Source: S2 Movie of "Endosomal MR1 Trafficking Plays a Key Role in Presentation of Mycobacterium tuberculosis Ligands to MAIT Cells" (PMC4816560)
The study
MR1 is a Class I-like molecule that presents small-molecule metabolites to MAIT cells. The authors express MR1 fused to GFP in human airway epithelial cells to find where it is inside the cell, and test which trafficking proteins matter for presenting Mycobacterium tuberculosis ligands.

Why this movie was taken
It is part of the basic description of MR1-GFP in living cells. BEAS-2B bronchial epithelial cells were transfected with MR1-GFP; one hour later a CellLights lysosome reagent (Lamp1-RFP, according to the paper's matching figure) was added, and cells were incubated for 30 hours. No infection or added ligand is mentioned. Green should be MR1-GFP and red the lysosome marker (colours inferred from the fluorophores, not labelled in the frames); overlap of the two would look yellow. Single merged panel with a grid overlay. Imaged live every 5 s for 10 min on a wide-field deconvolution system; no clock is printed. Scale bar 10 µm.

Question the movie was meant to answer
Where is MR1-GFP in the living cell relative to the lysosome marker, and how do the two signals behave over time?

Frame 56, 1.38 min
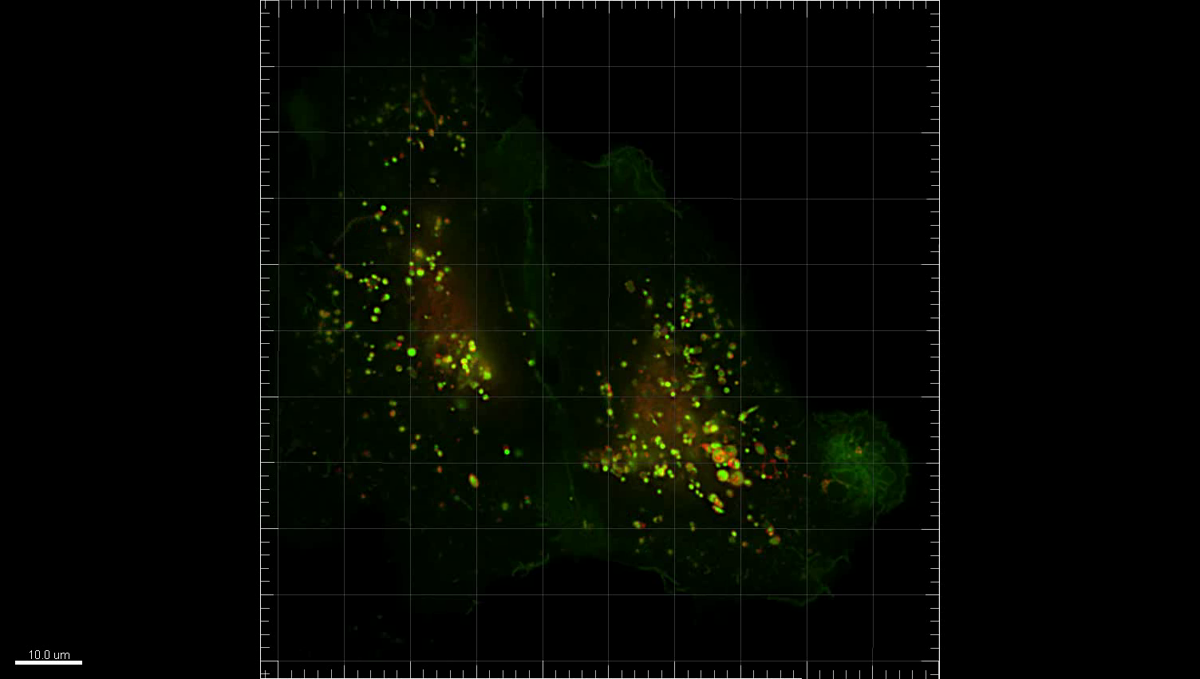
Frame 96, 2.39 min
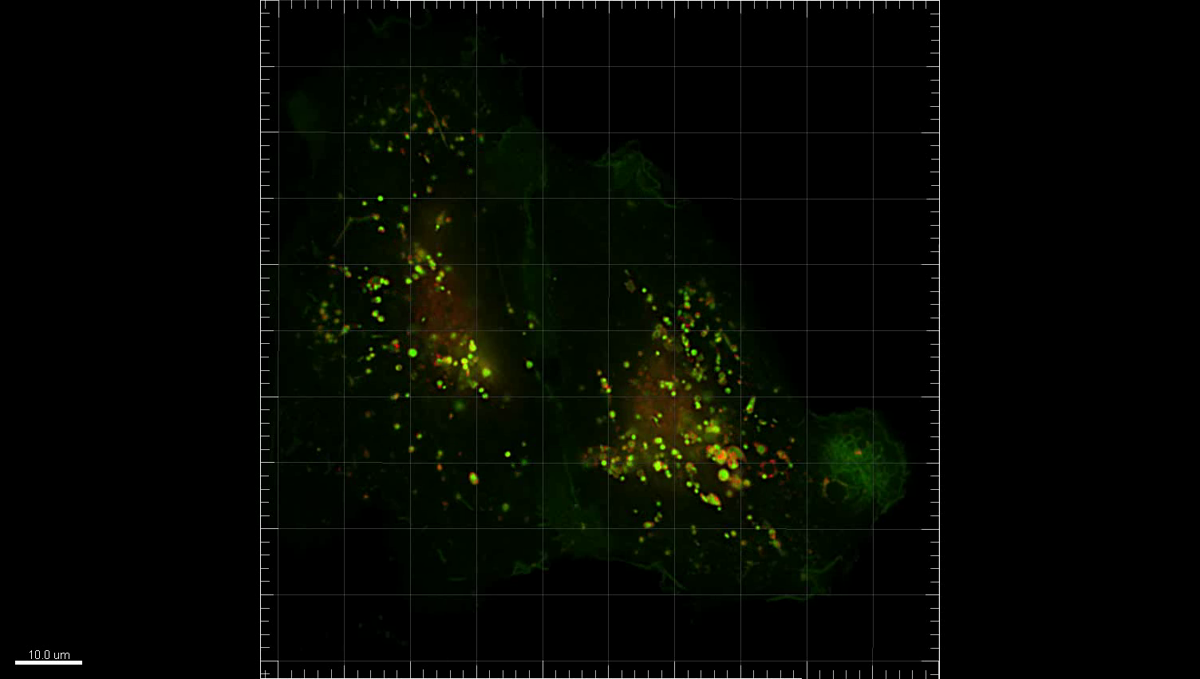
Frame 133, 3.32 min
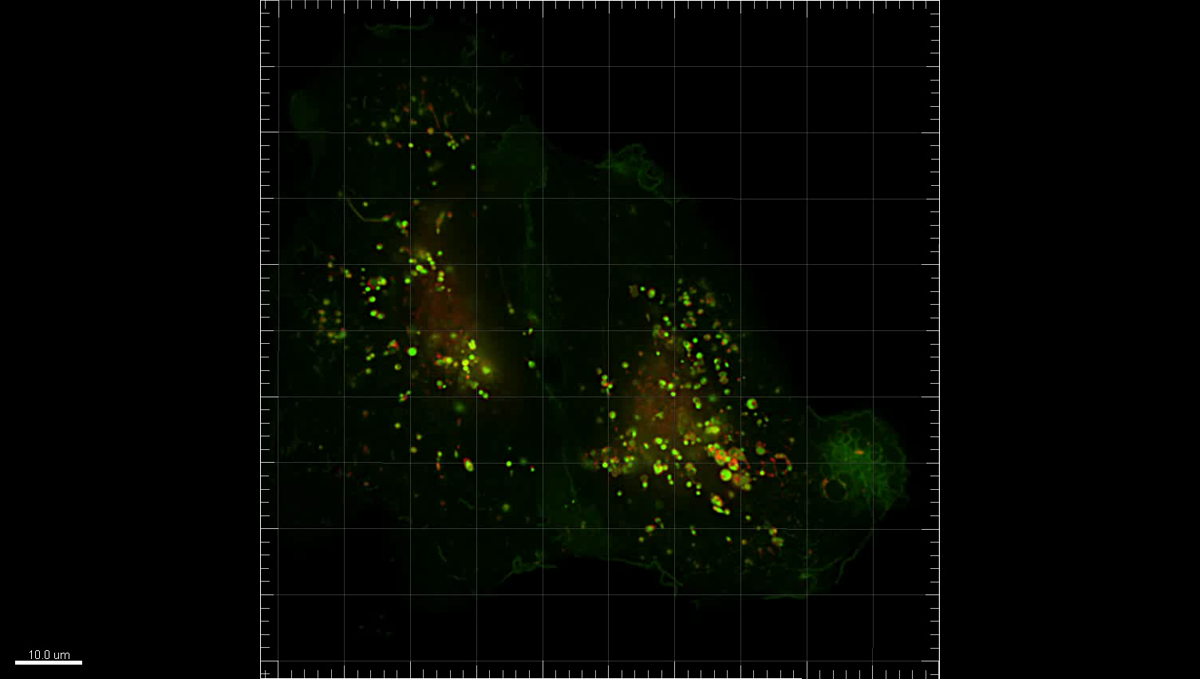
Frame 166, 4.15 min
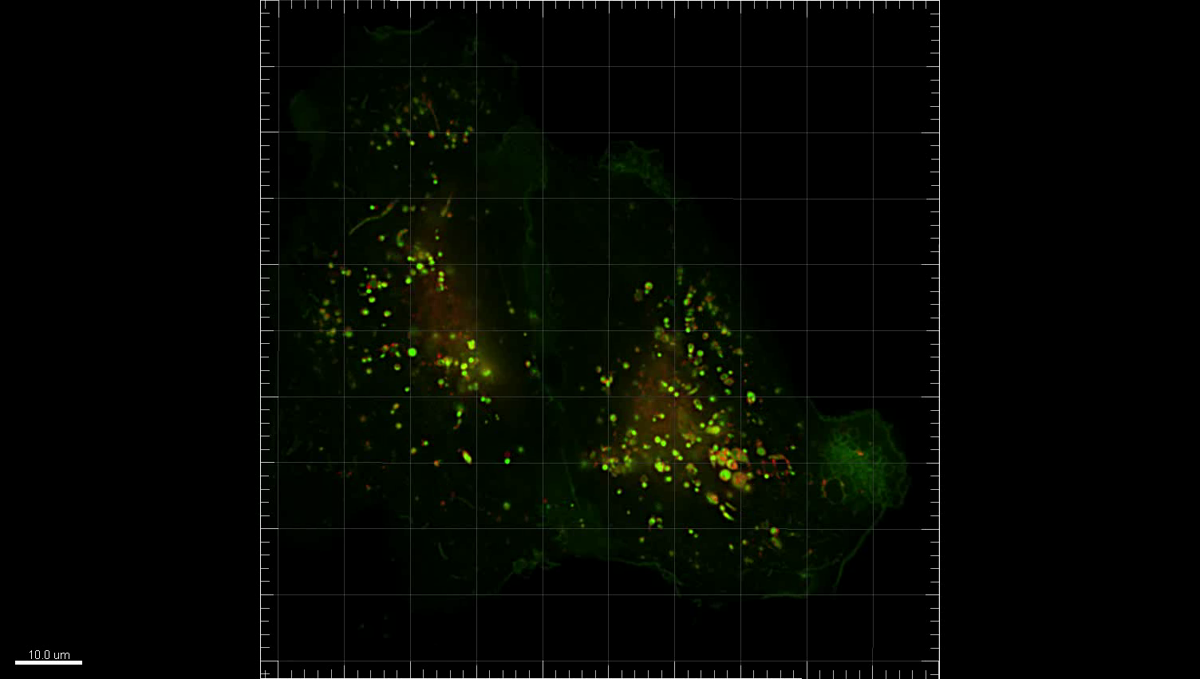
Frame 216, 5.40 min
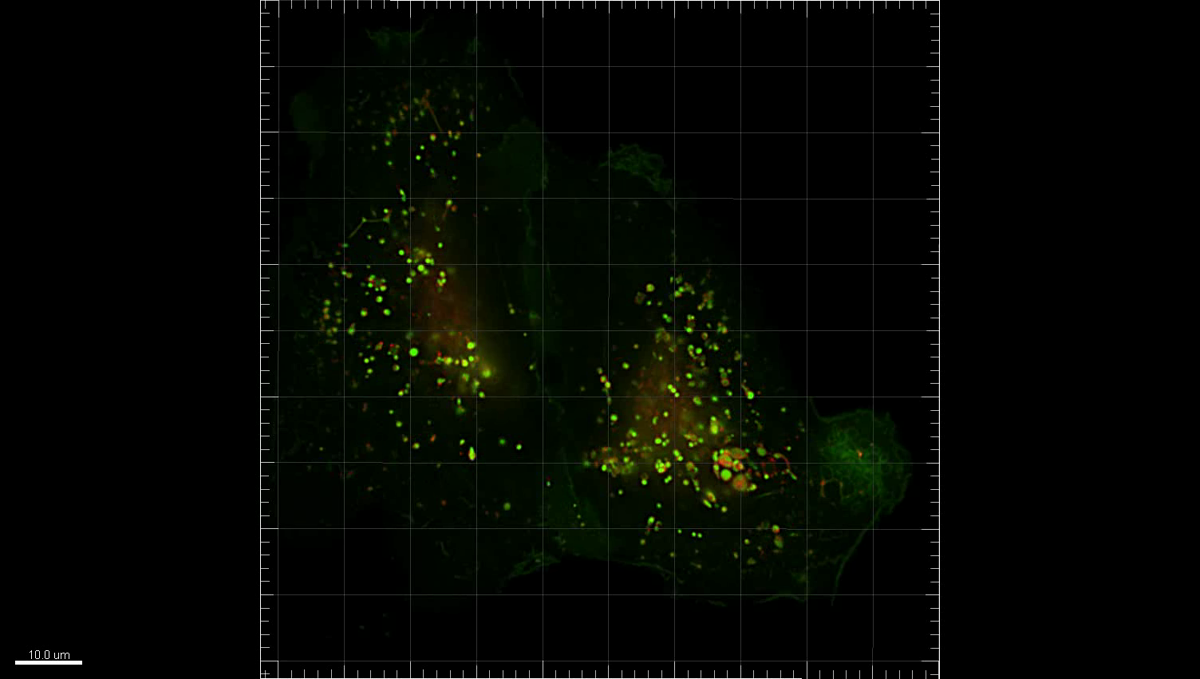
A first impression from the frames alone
MR1 and Lamp1 are graded along one tubule, with a Lamp1-rich base and a shaft relatively richer in MR1. Seen: the tubule lengthens from about 5 to 11 µm. Its base stays Lamp1-rich while its shaft carries relatively more MR1, and this lasts through periods when it is nearly still. A delay between channel exposures therefore cannot easily explain it. Established: tubules from endolysosomes can sort proteins for recycling or surface delivery. Inference: MR1 may be partly segregated from Lamp1 into tubular exits, a possible route by which a lysosomal MR1 pool returns to the surface. The background describes co-residence only and would miss such sorting. No fission or delivery is seen.

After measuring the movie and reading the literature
Lysosome marker lags behind in a growing tubule
In one tubule of one cell, the thin shaft carries proportionally less of the lysosome protein Lamp1 than its base for part of a movie, while its MR1-to-Lamp1 balance is merely that of ordinary vesicles; a second tubule in the same cell is mostly even, and sorting of MR1 was not shown.

What could not be tested comes first: there are no raw channels, no inert membrane marker, and no way to show that base and shaft share one membrane. The finding rests on 1 of 2 tubules traced, in one cell.

The tubule exists. It lies in the top vesicle group of the left cell and ends as an arc. It grows from 5 to 10 µm, falls back to 5 µm and regrows to 11 µm, so there are two cycles rather than one lengthening. The movie holds only about 41 different images.

The gradient is partly there. At steps 20-36 the base has a displayed Lamp1/MR1 ratio of 1.4-2.2 and the shaft 0.74-1.37, in 8 of 8 sampled images. In 8 of 9 sampled images at steps 0-11 the first 4.5 µm is red with no fall. The far end is less red in 5 of 6, but yellow vesicles lie there, and the base point shifted about 2 µm between the two periods. At the end the gradient is weak in two images and reversed in one. Red and green shafts overlie within 10-30 nm in the middle period, so delayed exposure is excluded.

The reading needs changing. MR1 is not concentrated in the shaft: it falls two-fold from base to shaft while Lamp1 falls four-fold. The shaft resembles the average vesicle at 0.75-0.8; the base is unusual. "Lamp1 stays behind" fits better than "MR1 is sorted out".

Colour compression is the main artefact. Synthetic uniform tubules of ratio 2.2 read 1.3-1.6 in the shaft after re-encoding, and about 1.0 at harsh settings. It inflates the contrast but probably does not create it, since the same shaft stayed strongly red earlier. Bleaching of about 25% is too small.

The main biological rival is a Lamp1-rich lysosome touching the end of an ordinary tubule. The shaft sways while its end stays put, favouring attachment, but contact and continuity look alike here.

It does not clearly repeat: the other long tubule is flat in 6 of 8 images, with a redder base in two. The other movie has no Lamp1.

The source paper counts co-localizing spots; Fig 1, S3 Fig, Fig 6 and the passages read show no tubules. The nearest paper opened describes LAMP1-negative tubules from LRRK2-positive lysosomes; Lamp1-positive reformation tubules are also known. What would be new is MR1 in a partly Lamp1-depleted tubule, seen once. Cause, exit and delivery to the surface are untested.

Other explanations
1. The base is a separate Lamp1-rich lysosome or tubule touching or overlying the end of an ordinary MR1/Lamp1 tubule: about 35%. For: base composition is the outlier and the shaft is average; the early red piece was an element of its own (tp0-5, R/G 2-3); yellow vesicles meet its distal end at tp6-11; a second red piece lies above it at tp12-18; a green spot lies under the base from about tp38. Against: the contact persists through the second growth cycle while the shaft sways.
2. Compression and display scaling as the whole cause: about 16%; as a contributor, near certain. For: a check as above; shaft values of 0.8-0.9 coincide with the codec-neutral value of about 0.85; red background is about 1 unit, so a red cut-off could remove dim red. Against: the same thin shaft kept R/G above 2 at tp0-11; dim puncta are not greener than bright ones.
3. Bleaching: about 3%. Global red loss is about 25% and puncta R/G falls about 24%, against about 60% in the shaft.
4. Sequential exposure delay: about 1% (10-30 nm offset).

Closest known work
Nearest opened: PMC12459091 (passages): tubules from LRRK2-positive lysosomes that lack lysosomal membrane markers including LAMP1, with JIP4/RILPL1, and that undergo fission. Same: Lamp1-poor tubule from a lysosome. Differs: Lamp1 absent rather than reduced, damaged lysosomes, no MR1. What would be left as new: MR1 as a cargo of a partly Lamp1-depleted tubule, seen once.
PMC8632344 (passages): LAMP1-positive reformation tubules in starved cells; over 5 um very rare in fibroblasts. Same: long lysosomal tubules. Differs: Lamp1 marks the tubule, no cargo ratio.
PMC7156633 (passages): kinesin-1 allows scission of early-endosome tubulations and affects MHC-I recycling in dendritic cells. Differs: early endosomes, no Lamp1/MHC ratio.
PMC7699632 (passages): Rab6 regulates MR1 recycling to the TGN; no passage on tubules.
PMC13478399 (passages): sorting endosomes in MR1 presentation; tubules only as known Stx12-associated network.
PMC12331044 (passages): MR1-LAMP1 co-localization; no passage on tubules.
MHC class II lysosomal tubules in dendritic cells are recalled from memory only; searches returned no open paper showing them.

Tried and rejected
First examined another long tubule of the left cell, then used it as the control. Raw pixels replaced by cross-section sums and a colour-loss correction from the blue channel. JPEG, H.264 and MPEG-4 re-encoding of synthetic tubules (a check failed on memory). Bleaching and exposure delay rejected as whole causes. Display-threshold bias checked on about 500 puncta per time point: none toward green, but dim values sit near the codec-neutral ratio, so the check is weak. The Wilcoxon p of 0.002 is over 11 time points of one object and is not a biological replicate test. Not run: early traces re-anchored at the late base position; inert membrane normalisation; continuity test.

